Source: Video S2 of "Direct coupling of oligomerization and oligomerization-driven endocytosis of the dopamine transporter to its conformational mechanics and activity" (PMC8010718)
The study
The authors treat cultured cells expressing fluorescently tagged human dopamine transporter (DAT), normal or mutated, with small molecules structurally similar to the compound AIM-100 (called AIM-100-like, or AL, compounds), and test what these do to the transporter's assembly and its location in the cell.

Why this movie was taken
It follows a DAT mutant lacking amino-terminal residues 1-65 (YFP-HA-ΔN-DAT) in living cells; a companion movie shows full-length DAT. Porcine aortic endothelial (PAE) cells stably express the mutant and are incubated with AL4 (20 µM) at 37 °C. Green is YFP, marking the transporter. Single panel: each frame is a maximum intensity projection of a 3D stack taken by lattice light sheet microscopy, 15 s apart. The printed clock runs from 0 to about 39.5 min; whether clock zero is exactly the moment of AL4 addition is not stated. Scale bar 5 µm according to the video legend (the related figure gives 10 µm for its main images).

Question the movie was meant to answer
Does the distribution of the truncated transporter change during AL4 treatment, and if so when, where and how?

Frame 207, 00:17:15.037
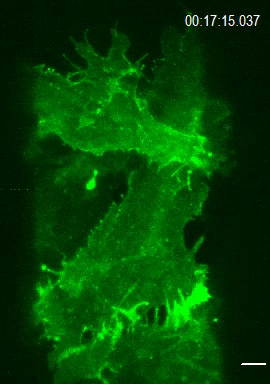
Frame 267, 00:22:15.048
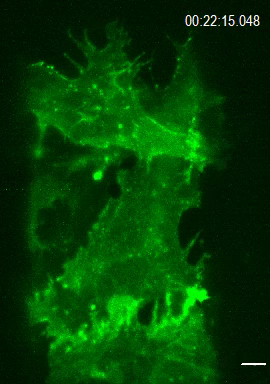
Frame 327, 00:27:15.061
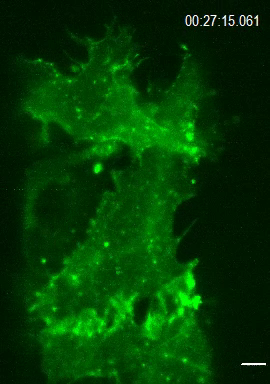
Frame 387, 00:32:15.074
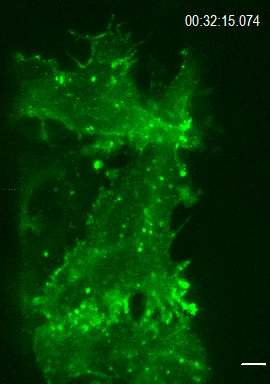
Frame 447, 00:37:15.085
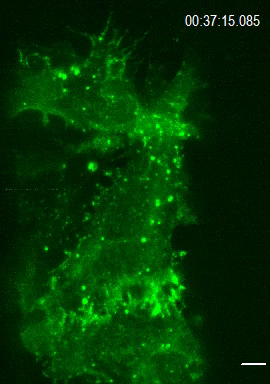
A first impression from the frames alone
Rows of puncta appear along pre-existing smooth membrane lines in three cells. Frames: the smooth ridge of the upper left cell lengthens by about 14.5 min and becomes a row of beads. A faint curved line across the central cell, visible from roughly frames 137-191, carries a short row of evenly spaced beads at frame 300 and still holds isolated spots at 436-463. A line in the lower cell has spots in a row by frames 422-447. The notes treat only the ridge. Knowledge: thin membrane tubes and folds can pearl, and DAT prefers strongly curved membrane; the truncated form lacks residues needed for filopodial targeting. Inference: some puncta may form by beading of surface ridges or overlapped cell edges, or be endosomes held along a cytoskeletal bundle. In the first case, part of what looks like endocytosis would be surface reorganization.

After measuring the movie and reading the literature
Spots on membrane lines: mostly traffic, probably
In one movie, transporter-filled spots line up on three existing membrane lines; on one line a followed spot ran back and forth as a trafficking vesicle would, on a second the cause is unclear, and the third, a short-lived ridge, may have broken into spots.

No depth data, surface label, endosome marker or vehicle movie is available, so what the spots are cannot be settled here. With that limit, this is what the pixels show.

The dopamine transporter (DAT) leaves the cell surface under AIM-100-like drugs. The first reader saw spots in rows on faint lines and asked whether some are beaded surface folds instead of vesicles. Rows can be seen on all three lines named, each in one place in one movie. They do not behave alike.

On the lower line, spots are about twice as frequent as on random control lines after about 21 min, though only 7 of 34 single time points are significant and controls were not matched for brightness. One spot was followed reliably. It reversed direction more than once over 4 µm while the cell moved under 0.2 µm, and the line did not fade. That is what a vesicle on a track would do, and not what a static bead would do. On the central line, beads shift and disappear, but no spot was tracked, and the excess was present early and did not grow. Traffic there is only the leading guess.

In the upper left cell a 9 µm ridge looks beaded, collapses, and blobs appear off its line. Signal stays roughly level, but the automatic spot count falls and ridge pixels partly recover. Break-up into spots is about an even bet.

In Video S3, one line in wild-type cells and one in the TM4-9 mutant become spotted in place as they fade. Some wild-type peaks were there from the start, and abrupt jumps suggest refocusing or detachment. It is a lead on beading, not evidence on whether oligomerisation is needed.

The cells in this movie, captioned ΔN, appear in Fig. 9B labelled wild type, and the Video S1 cell appears there labelled ΔN. Captions or figure are swapped. The timing in the text suggests these cells are wild type, so reasoning from the lost N-terminus is unsafe.

The source paper already describes endosome-like vesicle motion. The group's 2018 paper reports DAT clusters within filopodia and laterally moving spots under AIM-100. What is left as new is small: one spot followed along one lasting line, and one ridge that may have broken up. The original 3D stacks, a surface HA label and a vehicle control would decide.

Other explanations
1. Static beading (pearling) of the lasting lines. For: lines become spotted in place in Video S3. Against: the lower spot moves and both lines persist. About 10% lower, 15% central.

2. Chance alignment, or easier detection on brighter lines. For: few single time points are significant, controls were not brightness-matched. Against: window means exceed controls on both lines; the lower spot follows the line. About 5% lower, 25% central.

3. Projection: spots at another depth superposed on the line. Maximum projections cannot exclude it; sustained following argues against it on the lower line. About 10% each.

4. Upper left: ordinary ruffle collapse with unrelated vesicles passing, or DAT clustering on the ridge without shape change. For: falling spot count; clusters within filopodia were reported in 2018. Together about 50%.

5. Display artefact. The followed lines are not saturated and motion spans many distinct time points; the corrupt last frames were not used. Under 5%.

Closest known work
Nearest opened: PMC5896956 (eLife 2018, same group; passages read; its figures and video not viewed). AIM-100 makes DAT form diffraction-limited clusters; DAT 'moved away from filopodia or formed clusters within the filopodia', some spots move laterally, and DAT collects in Rab5/EEA1 endosomes. Left as new: following spots along one lasting line, and one ridge losing its shape, under AL4. Small additions.

PMC8010718 (source, opened): mobile vesicles, no rows described.
PMC7018976 (passages read): theory of beads on membrane nanotubes from protein aggregation; no DAT.
Search-result openings only, not opened: PMC3167862, PMC9845747 (motor-driven endosome motion), PMC5511133 (DAT in filopodia), PMC8355319 (ruffles and macropinosomes).

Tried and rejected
First line fit: no excess, but biased away from spots; replaced. Spot count in the upper left region: went against beading. Early part of the spot track (before t107): probable identity swap, dropped. Even spacing as proof of pearling: lasts about 3 time points. Video S1 as a repeat: too short, no suitable line. Video S3: intensity CV along the line rose 0.29 to about 0.9 (WT) and 0.17 to about 1.4 (TM4-9), but only 2-4 peaks pass, WT peaks at two of the final positions exist from the start, and abrupt whole-line changes (near f191 in TM4-9, f179 in WT) suggest refocusing or line detachment; lines leaving the TIR field could also look like fading. So in-place beading there is likely, not proven.

